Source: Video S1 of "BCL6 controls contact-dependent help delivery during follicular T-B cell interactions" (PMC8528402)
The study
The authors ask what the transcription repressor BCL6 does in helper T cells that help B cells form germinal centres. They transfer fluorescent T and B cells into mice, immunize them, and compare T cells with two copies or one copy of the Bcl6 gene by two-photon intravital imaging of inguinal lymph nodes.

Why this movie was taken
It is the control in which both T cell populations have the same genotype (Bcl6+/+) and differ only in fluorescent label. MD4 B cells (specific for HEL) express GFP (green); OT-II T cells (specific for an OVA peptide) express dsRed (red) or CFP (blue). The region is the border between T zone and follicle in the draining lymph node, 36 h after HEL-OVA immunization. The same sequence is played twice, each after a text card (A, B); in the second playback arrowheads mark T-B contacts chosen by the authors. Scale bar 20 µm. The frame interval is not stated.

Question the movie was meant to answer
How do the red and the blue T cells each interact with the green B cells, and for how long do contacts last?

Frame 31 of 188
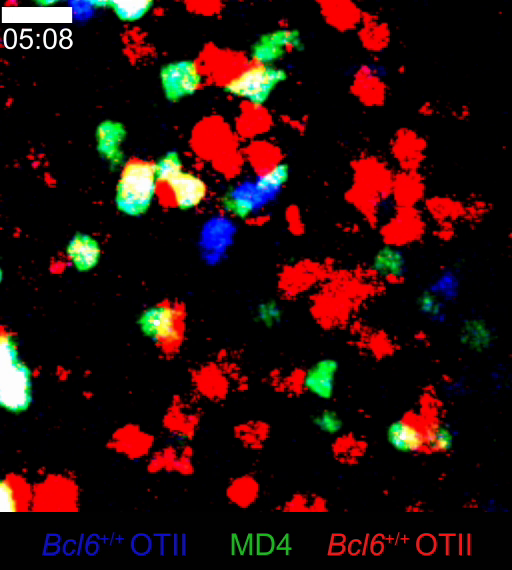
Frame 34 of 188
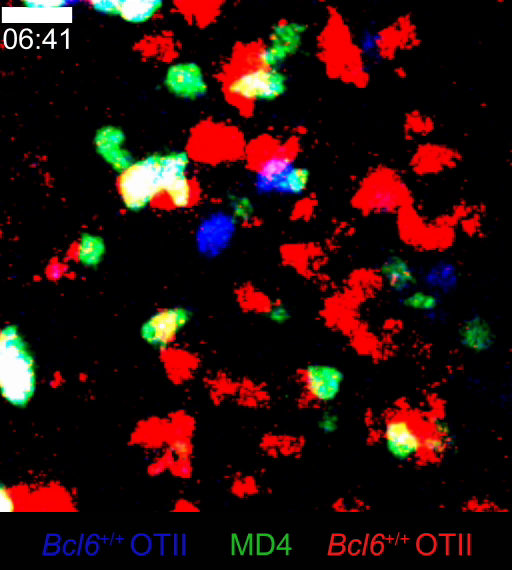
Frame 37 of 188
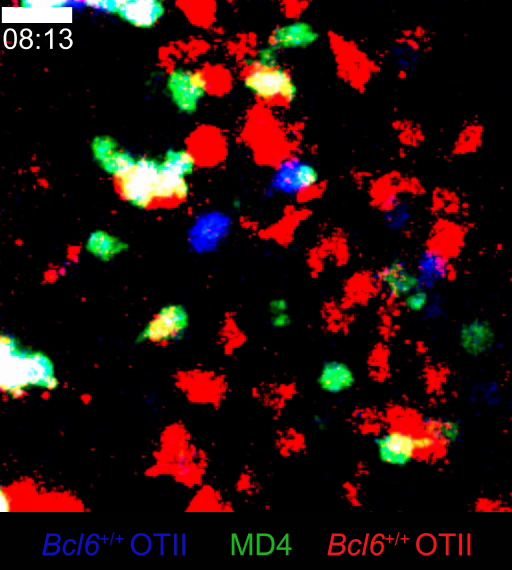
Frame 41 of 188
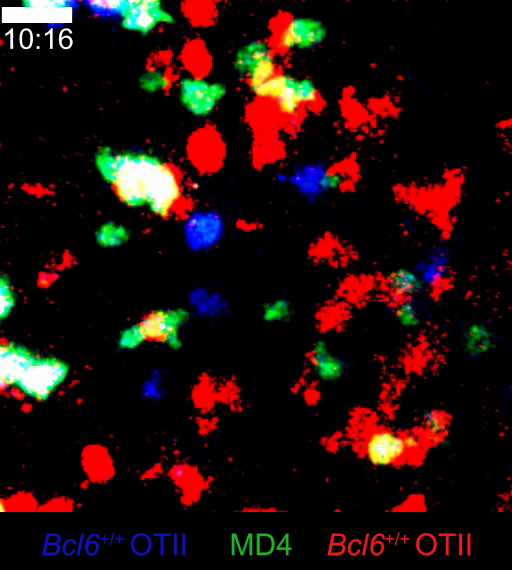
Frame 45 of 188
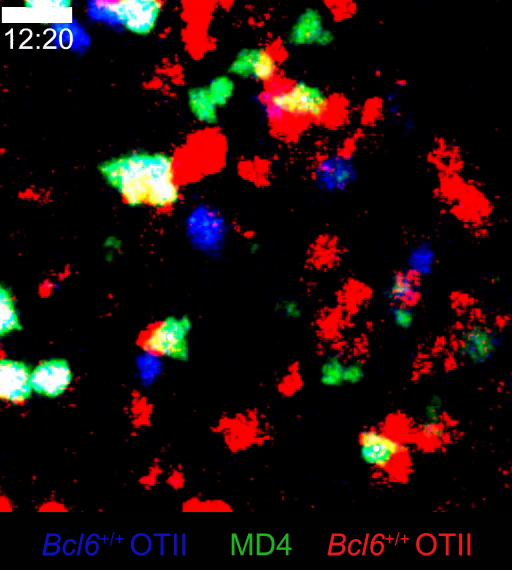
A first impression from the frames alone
A CFP helper T cell stays arrested for about 10 min without a visible B cell, then a B cell comes to it. Seen: from 5:08 to the end the T cell moves only about 5 µm. Until about 15 min no MD4 B cell clearly touches it. A dim B cell then drifts up, abuts it from about 16:57 and is still beside it at 26:43. dsRed T cells also visit it late on. Known: activated T cells usually crawl several µm/min unless held by antigen or adhesion. Inference: an unlabelled antigen-presenting cell, probably a dendritic cell, may hold the T cell, and the B cell may be joining that site. A B cell hidden out of depth or a sick T cell would look similar, although continued shape changes argue somewhat against a dead cell.

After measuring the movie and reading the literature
A helper T cell pauses between B-cell contacts
One helper T cell stays almost still for about 7-8 minutes with no labelled B cell visibly touching it, but a B cell had been against it just before, another fades into view beside it afterwards, and nothing in the film shows what held it.

First, what could not be tested: there is no z-stack, no label for dendritic cells, no calcium signal for this cell and no MHC block. The cause of the arrest is therefore open.

At the border between T zone and follicle, helper T cells crawl and often stop on cognate B cells. The first reader pointed to one CFP T cell that stops without one. The stop is real: 5.3 µm net in 21.6 min, and within 2.0 µm over frames 36-52, with field motion of only 1-2.5 µm. By a fixed rule it is 1 of 5 long CFP tracks in this movie.

The B-cell history was read wrongly. A green B cell lies within 1.5 µm of the T cell in frames 22-35, and within 0.4 µm at 6:41-7:11. It then shrinks in place from 38 to 0.8 µm2. The visible gap is therefore 7-8 min, ending at about 15:25. The second B cell begins as a speck 6 µm away at frame 45, swells nearly in place to 68 µm2 by frame 51, then touches and stays to the end. It appears beside a small dsRed fragment that had lain there for minutes.

The reading I favour, at about 40%, is a pause between two B-cell contacts, with B cells slipping out of and into the displayed depth. Disappearing in place is common here (7 of 18 interior B-cell track ends), but appearing in place is rare (1 of 18, this cell itself). A further test also went against tying the arrest to B cells: in the two T-B border movies, T cells without a visible B cell are arrested nearly as often as those in contact (CFP 10 of 111 against 43 of 352 windows; dsRed 27 of 129 against 121 of 455). The windows overlap and come from few tracks, but they raise the chance of an ordinary pause (about 30%) and leave room for an unlabelled presenting cell (about 25%). Long OT-II/dendritic-cell contacts at a late stage are documented, and such cells sit at this border.

Video S2 has 2 of 36 long CFP tracks of the same kind, one clear by eye. The follicle movie had no long CFP track. Figure S2 of the source plots single contact durations and leaves out T cells between contacts.

What remains is one T cell seen to hold still between two B-cell contacts. A z-stack would decide about hidden B cells; a CD11c or MHC II reporter with a calcium reporter would test the presenting cell.

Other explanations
1. Antigen-independent pause, crowding, adhesion to stroma, or a rounded pre-mitotic or poorly motile cell; about 30%, raised. For: arrest is about as frequent without as with visible B contact; the cell is large and round in frames 39-41. Against: it changes shape, moved 9.7 µm in the first 5 min, does not divide in view and later keeps a B cell.
2. Unlabelled antigen-presenting cell (dendritic cell, or endogenous B cell) holds it; about 25%. For: arrest outlasts the visible contact and is not tied to visible B cells; PMC4558563 shows OT-II/CD11c-YFP contacts over 10 min at 72 h after 200 nm particles; cDC2s sit at the T-B border. Against: no DC label, no calcium reporter for this cell, no MHC block, so none of the needed tests can be run; the B cell is not seen to come from a distance; 40 nm particles gave only about 2-min contacts.
3. A persistent dsRed process as tether; under 5%. A red fragment stays 2-5 µm away and nearly touches at frames 43-45.
4. Registration, drift or repeated frames; excluded. Block motion 1-2.5 µm; frame differences never reach zero in the first playback.

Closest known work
Nearest opened: PMC4558563 (Benson 2015, passages read): dsRed OT-II cells in CD11c-YFP mice, contacts over 10 min and slower T cells at 72 h with 200 nm antigen; MHC II blockade then ablates Tfh generation. Same: late long arrest of OT-II cells. Differs: labelled DC, 72 h, popliteal node, no B cell joining shown. What is left as new is only the order of events in one cell (B contact, still gap, B contact), not its cause.
PMC6170619 (review, passages read): cDC2s at the T-B border prime early Tfh; same place and idea, no such event.
PMC4624673 (passages read): OT-II cells reach the T-B border within 24 h; no motility arrest in the passages read.
PMC8528402 (source, passages read): long T-B conjugates at the border, citing Okada 2005 and Qi 2008, which my searches did not return and which I have not compared.

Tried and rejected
Green inside the T cell as evidence of an overlying B cell: it mostly follows CFP saturation. Drift as cause of arrest: rejected. Division at frames 43-48: rejected by eye, the second blue body is a dim CFP cell seen separately at frame 41. Arrest tied to visible B contact: not supported, B-free and contact windows are arrested at similar rates. The first nearest-B-cell measure (28.3 µm in every frame) was a coding error, replaced in a check. A check failed on a software argument and was rerun as a check.

